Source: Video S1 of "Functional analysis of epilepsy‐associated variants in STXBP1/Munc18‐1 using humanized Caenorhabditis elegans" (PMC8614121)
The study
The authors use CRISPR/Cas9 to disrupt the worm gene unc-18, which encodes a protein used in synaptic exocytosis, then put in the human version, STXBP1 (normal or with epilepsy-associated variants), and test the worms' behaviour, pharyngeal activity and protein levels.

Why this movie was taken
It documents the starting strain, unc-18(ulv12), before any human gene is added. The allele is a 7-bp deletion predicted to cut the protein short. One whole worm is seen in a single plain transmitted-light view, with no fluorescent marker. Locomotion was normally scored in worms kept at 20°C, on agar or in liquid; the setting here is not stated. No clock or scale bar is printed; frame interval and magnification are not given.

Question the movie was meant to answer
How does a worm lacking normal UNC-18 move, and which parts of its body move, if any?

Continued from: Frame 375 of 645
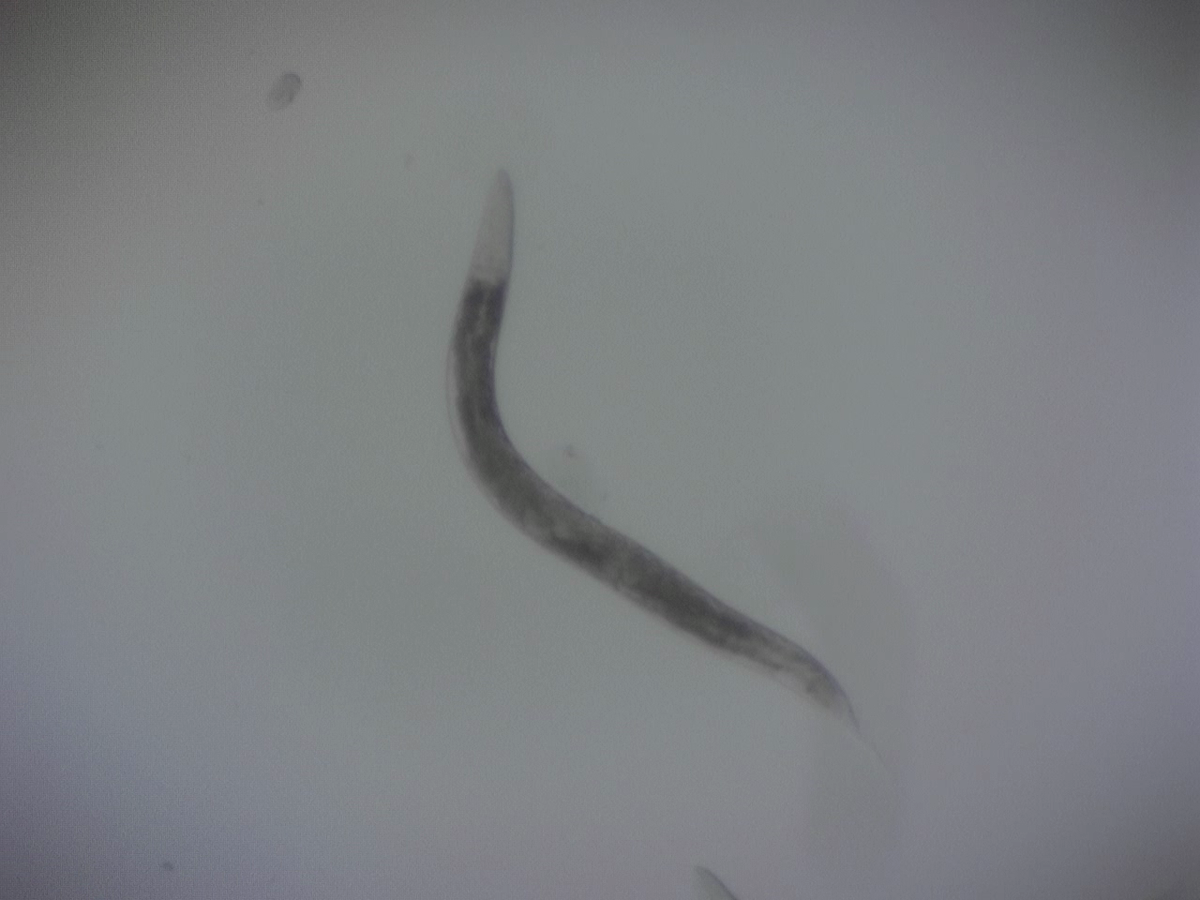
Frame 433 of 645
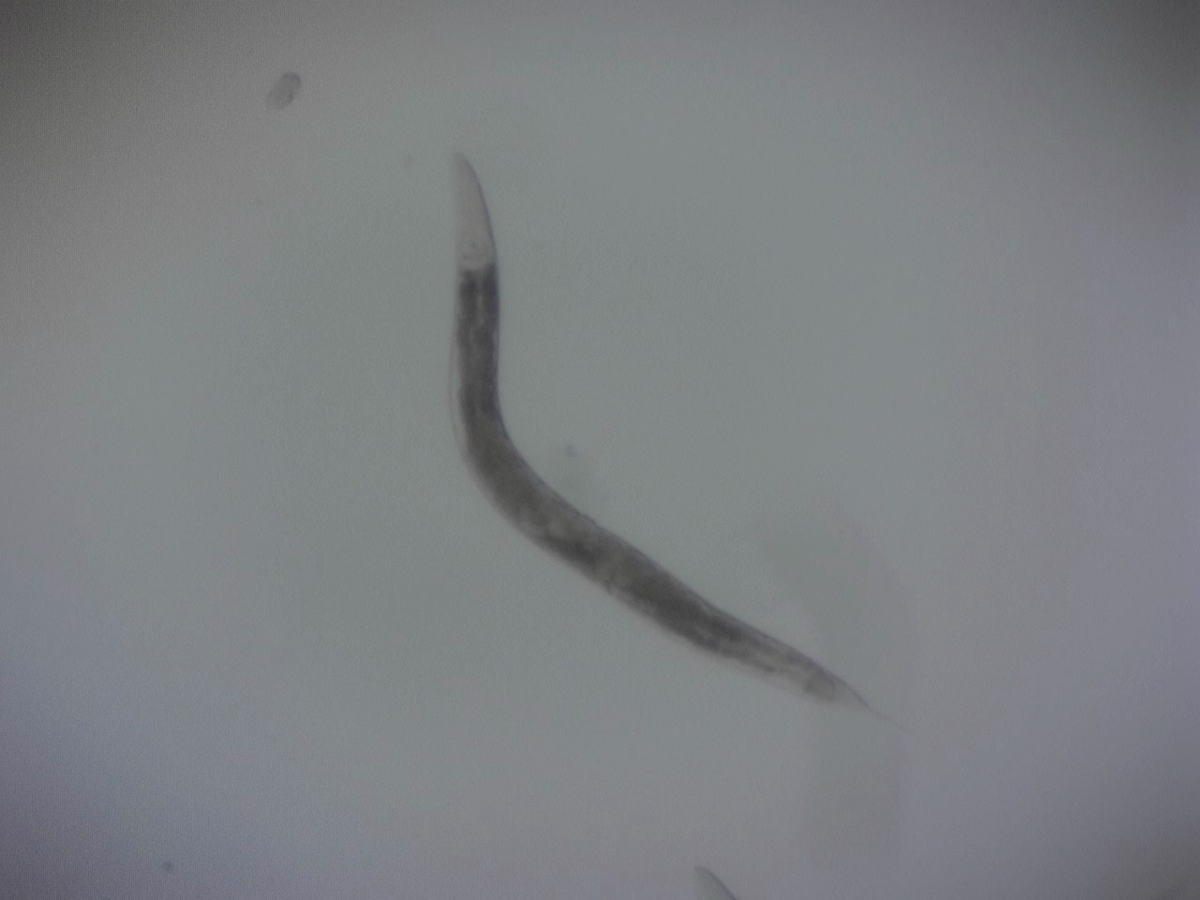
The mutant turns its head to the other side again, this time past straight, so muscle on the outer side of the neck is probably contracting, not just the inner side letting go. Four small retractions come first, each about a tenth of the pharynx's length. Most of the swing then occurs in the second half of the interval, as the head lengthens and the retractions pause, leaving the head bent about 14° against the neck behind it.

The front of the intestine straightens and edges forward by about 2% of body length, while the midbody advances by about half a percent. The remaining bend now sits farther back, which resembles the start of a backward-moving wave. However, that part was already bent, so unfolding of the anterior curve explains it equally well.

The tail loses its remaining hook early, before the head swing, and then stays straight. That order supports slow local relaxation of tail muscle over pulling by the head.

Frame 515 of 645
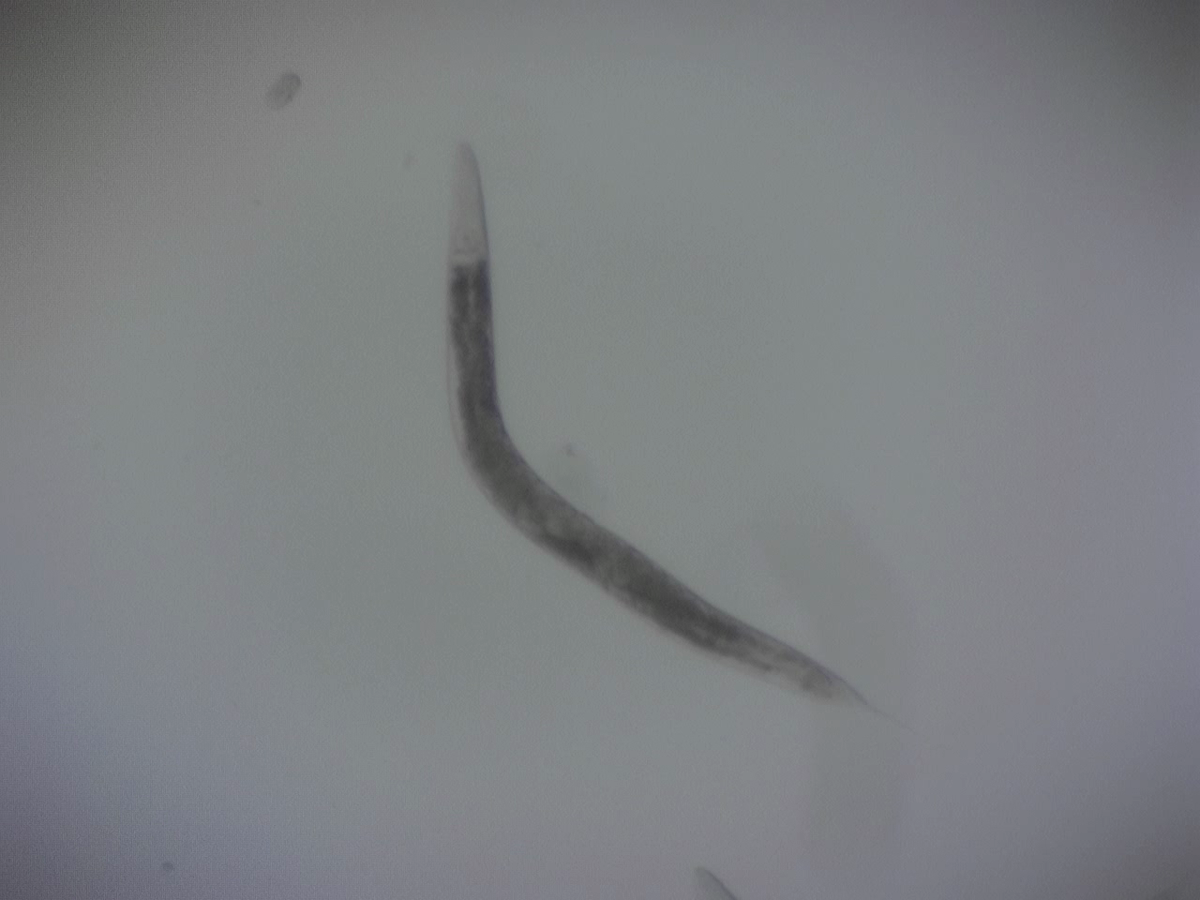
The mutant's head retracts about six times, resuming the rhythm after its pause, and the neck leans outward once with the head. The front of the intestine shifts back with the larger retractions, which favours real shortening, probably brief contraction on both sides. A defecation cycle fits poorly, because the pulses recur about every ten frames and the tail shows no matching contraction.

During the strongest retraction the head swings farther outward, so outer-side muscle is probably contracting more than the inner side. The neck behind it leans outward by only about 5° at nearly the same time, then both return, and the head ends almost in line with the neck. A weak wave from head to neck could look like this, but the order is too close to call, and a neck pulled over by the head or recoiling would do the same.

Nothing spreads farther back. The midbody creeps forward by less than 1% of body length, and the tail stays straight. Residual transmission apparently still fails to recruit the trunk.

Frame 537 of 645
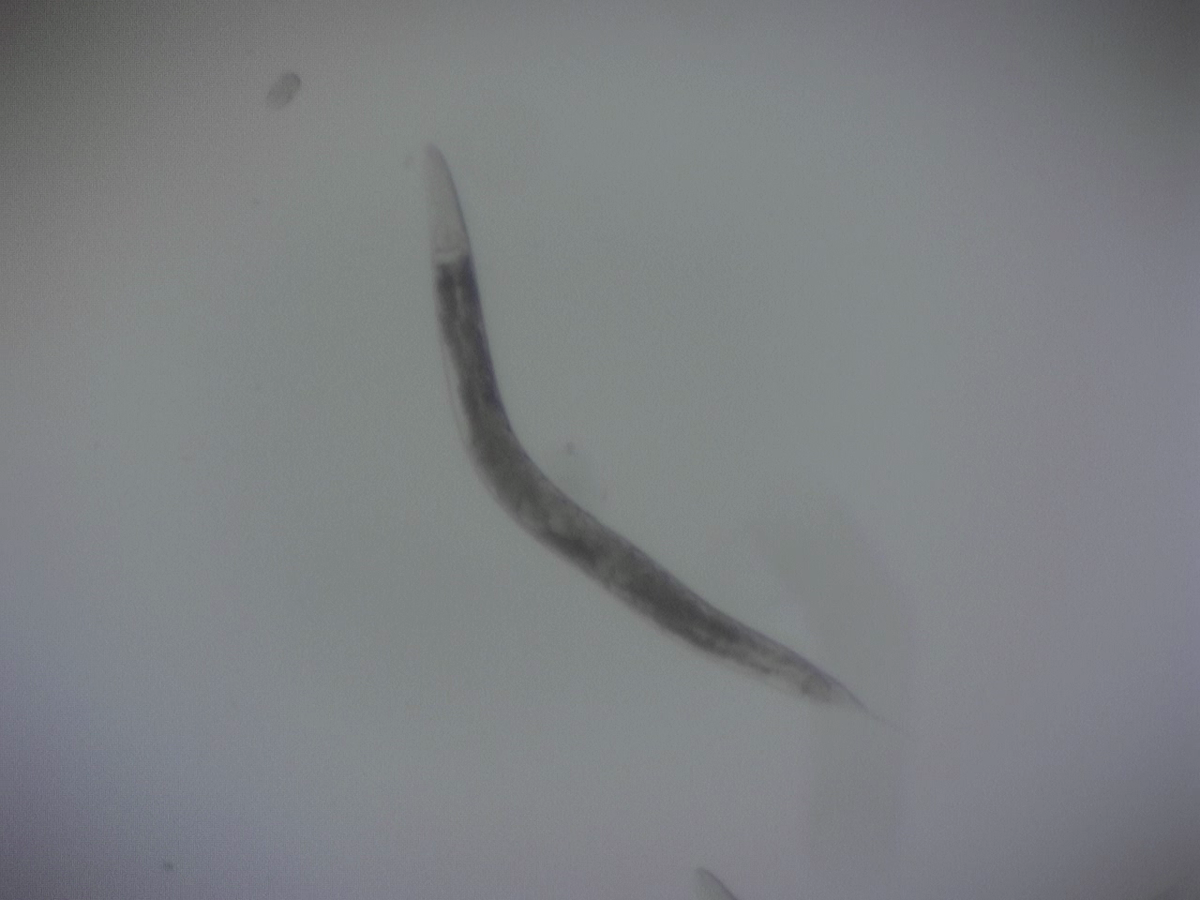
The mutant's outward bend reaches farther back and opens the anterior curve, so more than the head is moving, but it still does not travel. The head leans outward early, and the front of the intestine follows gradually through the second half, ending in nearly a straight line with the head and tilted roughly 10° farther outward. This head-then-neck order modestly supports a weak wave. However, the deeper curve only opens and never reverses, so inner-side muscle relaxing and the cuticle springing back could do the same without any signal being passed along.

Midway the head shortens by roughly a tenth of the pharynx's length and quickly re-extends, with the front of the intestine shifting back slightly, another of the brief contractions on both sides. The bend behind the neck shifts slightly, but the rear trunk and straight tail barely change. Residual transmission apparently still does not produce a full-body wave.

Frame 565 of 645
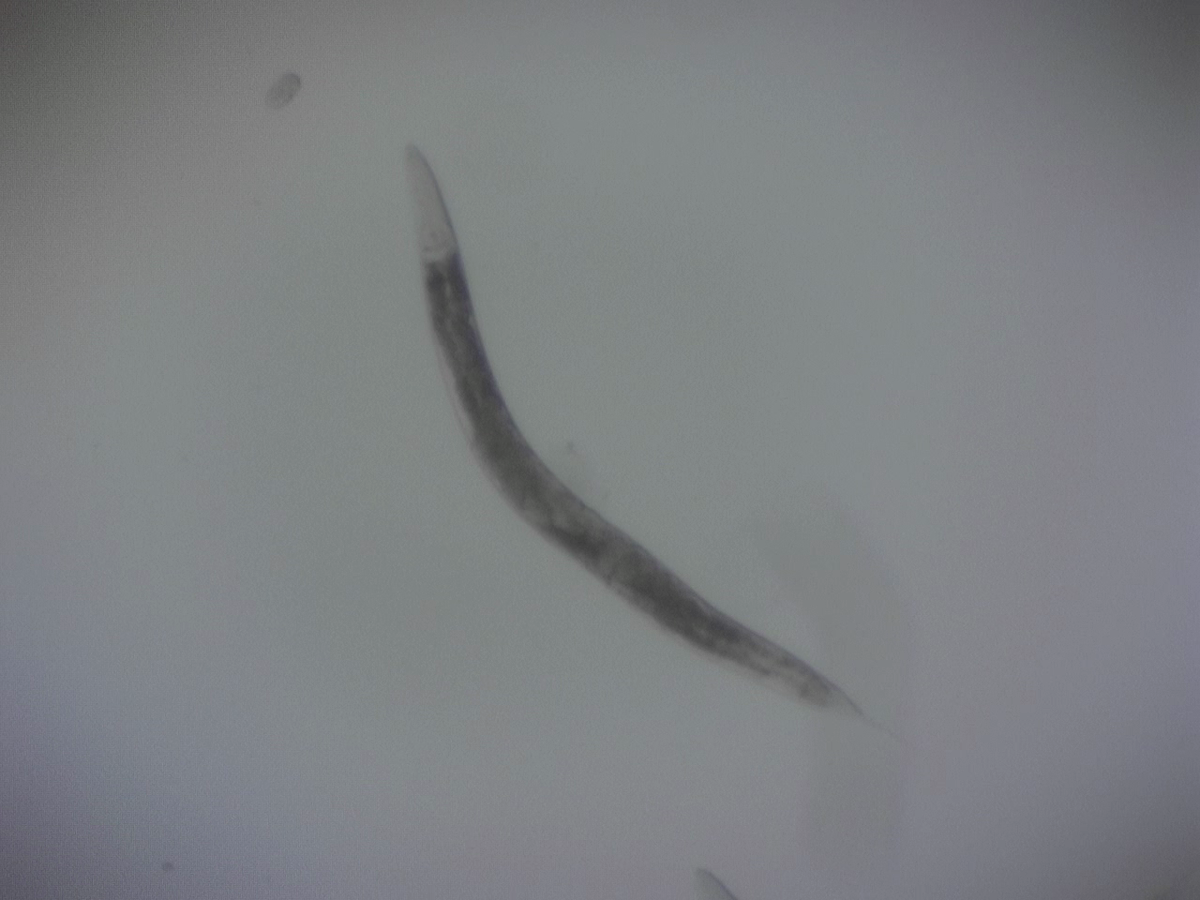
The mutant carries its outward bend a little further through the neck, again without moving the trunk. Its head shortens by about a tenth of the pharynx's length and re-extends, then shortens again as it swings outward around the middle of the interval. The front of the intestine follows just after and then holds its new angle while the head lengthens. The swing starting during a shortening suggests that muscles on both sides of the head contract together, with the outer side slightly stronger.

The head leads the neck for a second interval running, which makes a weak spread of the bend a little more likely. Still, the anterior curve only becomes shallower and does not reverse, so relaxing inner-side muscle and elastic recoil remain possible.

The midbody, rear trunk and tail barely shift. Head muscles get their input in the nerve ring, whereas trunk muscles depend on ventral cord motor neurons. Residual release probably suffices for the first but not for sustained drive from the second.

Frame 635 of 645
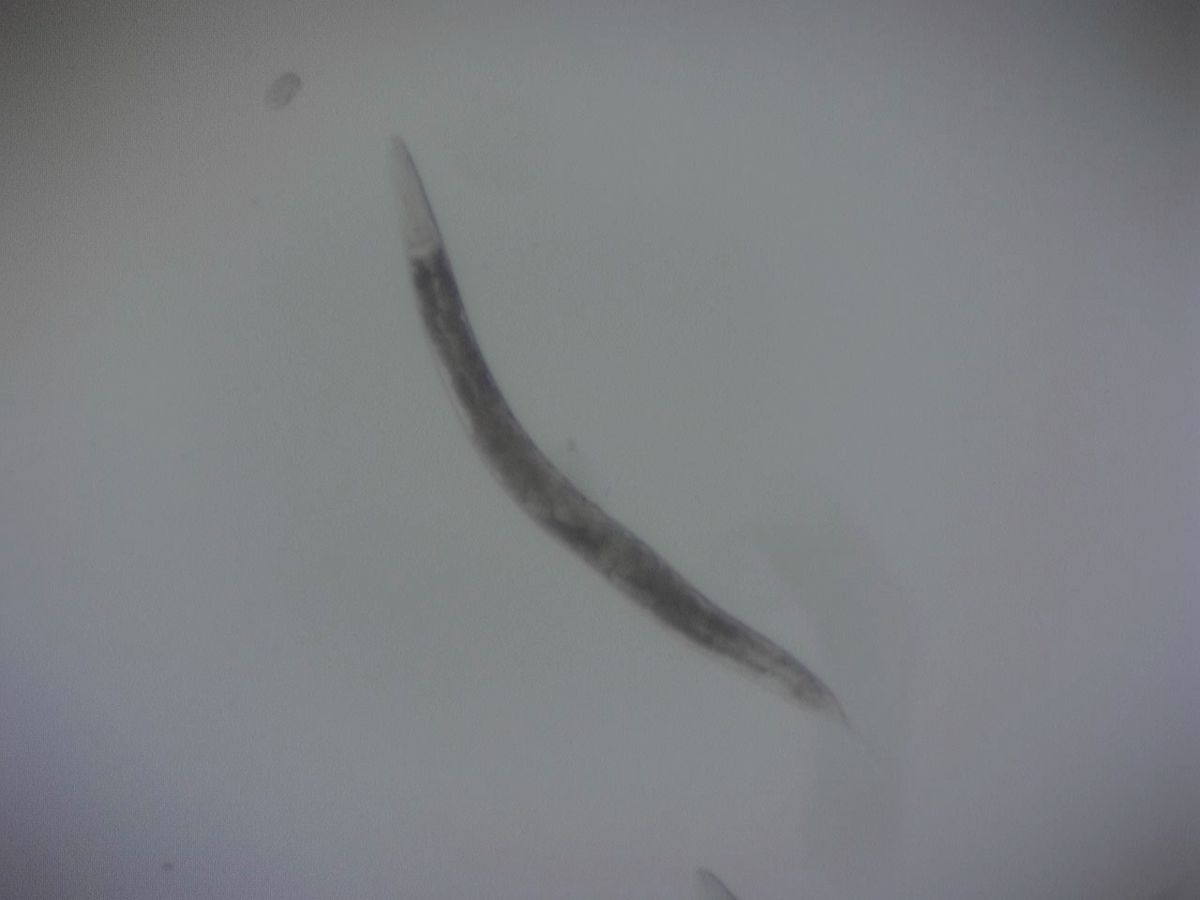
The mutant's rhythmic head retractions stop. One last weak pull comes early in the interval, then the head stays fully extended, about 5% longer than its usual length, for the rest of it. The head muscles on both sides have probably relaxed, so whatever paced the pulses has paused or ended; the movie does not show why.

Meanwhile the neck leans a few degrees farther outward. The head tip and the front of the intestine move nearly together and then hold, so the head-then-neck order of the last two notes is not clearly repeated. The anterior curve only becomes shallower, which outer-side contraction or inner-side relaxation could explain.

The tail stays almost straight until the very end, then bends toward its old hooked side. After earlier opening by probable relaxation, this return suggests renewed contraction of the same muscles, though a roll of the tail could contribute. The midbody shows no travelling bend beforehand, which argues against a wave arriving from the neck. The front of the intestine has crept forward by only about 1% of body length.

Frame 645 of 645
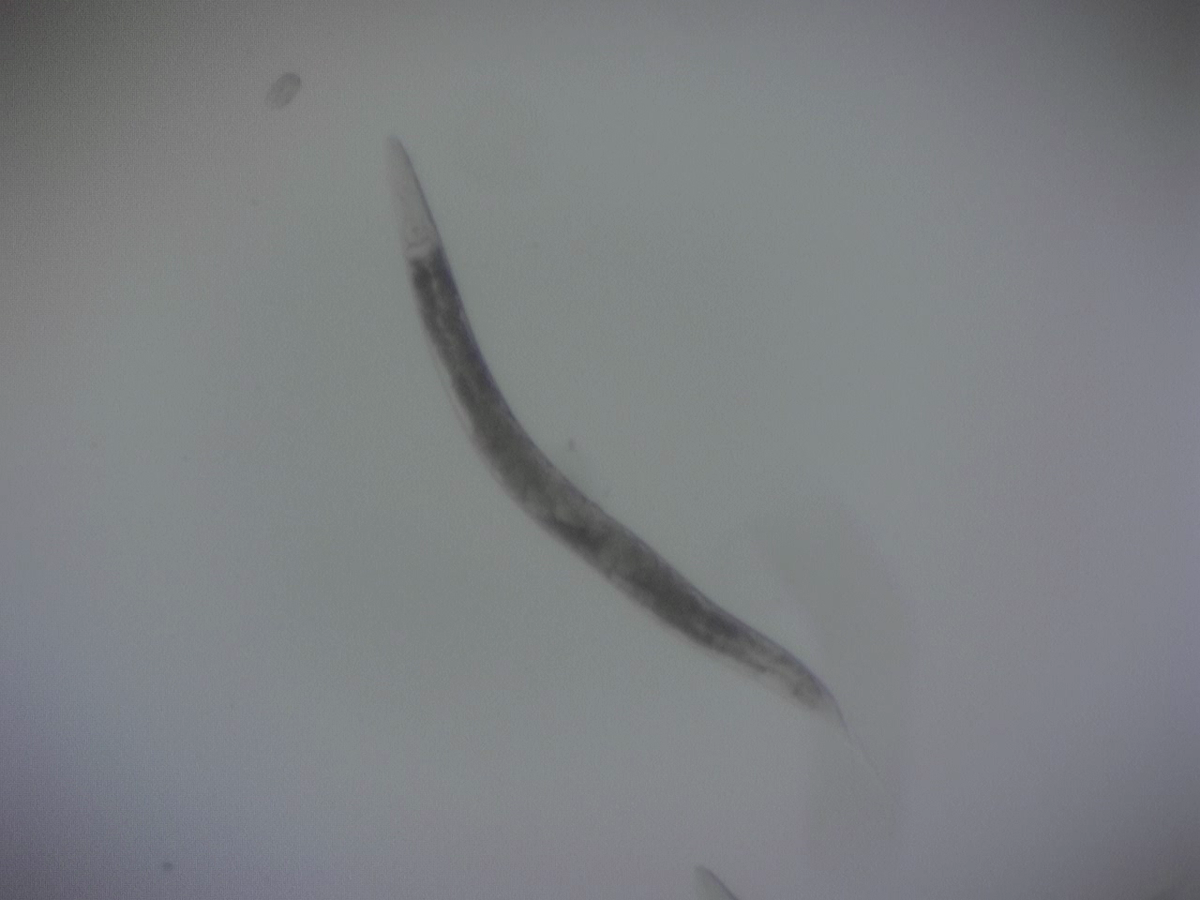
The mutant barely changes in these last frames. The tail bends a few degrees more toward its old hooked side, while the head stays extended without pulsing and the front of the intestine and the midbody stay in place. The tail's continued bending modestly supports renewed contraction of the same muscles, although a small roll remains possible. No bend passes along the trunk between the two ends.

Over the whole movie the head shortens and re-extends more than forty times before going quiet, bends slowly to both sides, and the tail relaxes and re-bends, yet the midbody advances only about 5% of body length. If this is the unc-18 strain, leftover release probably supports these local movements without driving the trunk strongly enough for a propulsive wave; other work suggests that a related protein, UNCP-18, supplies part of what remains [PMC10697816]. The repeated pulses above a still rear also match the head bobs scored in worm seizure assays [PMC6200019], so a convulsant-treated worm is a real alternative. Untreated and treated worms of known strain would separate the two.

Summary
This worm's muscle still works at both ends, but its trunk is almost idle. The commonest movement is a rhythmic head bob: the head shortens by roughly a tenth of the pharynx's length and re-extends, more than forty times, usually every ten to twelve frames. The front of the intestine moves with it and the midbody does not. In a normal worm, motor neurons alternate contraction and relaxation on opposite sides and the bend passes along the trunk. UNC-18 supports the syntaxin-dependent vesicle fusion behind that signalling. If this is the unc-18 mutant, the movement probably runs on leftover release, which other work finds severely reduced but not abolished, with the related protein UNCP-18 able to compensate in part [PMC10697816].

On top of the bobs, the worm deepens both ends of a shallow S (frames 1–43), then bends its head slowly outward and inward, past straight to the outer side by 433. The neck leans outward from 515 to 565, a possible weak wave that fades before the midbody. The bobs stop after about 575 and the head stays extended. The tail hooks by about frame 70, opens in stages, is straight from about 395, and bends again by 635–645. The anterior curve deepens until about 415, then flattens without reversing. Actual times are unknown because the frame interval is not given.

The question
The movie answers this partly. The worm is not fully paralysed: its head bobs (5–575) and bends to both sides, its tail opens and re-bends (241–395, 631–645), and its neck moves less, mainly flattening the anterior curve (515–635). Its midbody and rear trunk keep nearly the same shape, no wave crosses them, and the midbody advances only about 5% of body length. A straight-lying worm in another of the paper's movies shows no comparable bobs over 440 frames, so they are not a general feature of this kind of recording, but that worm's strain and treatment are not stated. This movie does not show that UNC-18 loss is the cause. Repetitive extension and retraction of the head above a paralysed rear is how convulsions appear in GABA-receptor mutants given pentylenetetrazol [PMC6200019], so a treated worm remains possible. Pharyngeal pumping cannot be judged.

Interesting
1. The head bobs are regular, spare the trunk and then stop. Muscles on both sides may contract together because inhibition is weakened along with excitation, or because a convulsant is present. I am confident of the shortening and unsure of the cause. Counting bobs in mutants and controls with and without the drug, then imaging calcium in opposing head muscles, would test this.

2. The tail straightens before the head's outward swing at 405–433 and re-bends at 631 without a preceding trunk wave. It may have local drive: in normal worms, the rear circuit can oscillate when the front is silenced [PMC5780042]. My confidence is moderate, since a roll could mimic re-bending. Tracking curvature along many worms, then silencing tail motor neurons, would separate these.

3. The worm creeps toward its head without a propulsive wave. Head bobs could ratchet it along if friction differs by direction, but it advances fastest while the tail opens (323–375) and hardly at all from 433 to 565, when bobs continue. Push from the straightening tail may therefore matter more. View drift is under 1% of body length and does not explain the creep, but the mechanism is a guess. Tracking on agar of different stiffness, with tail muscle silenced, would test this.

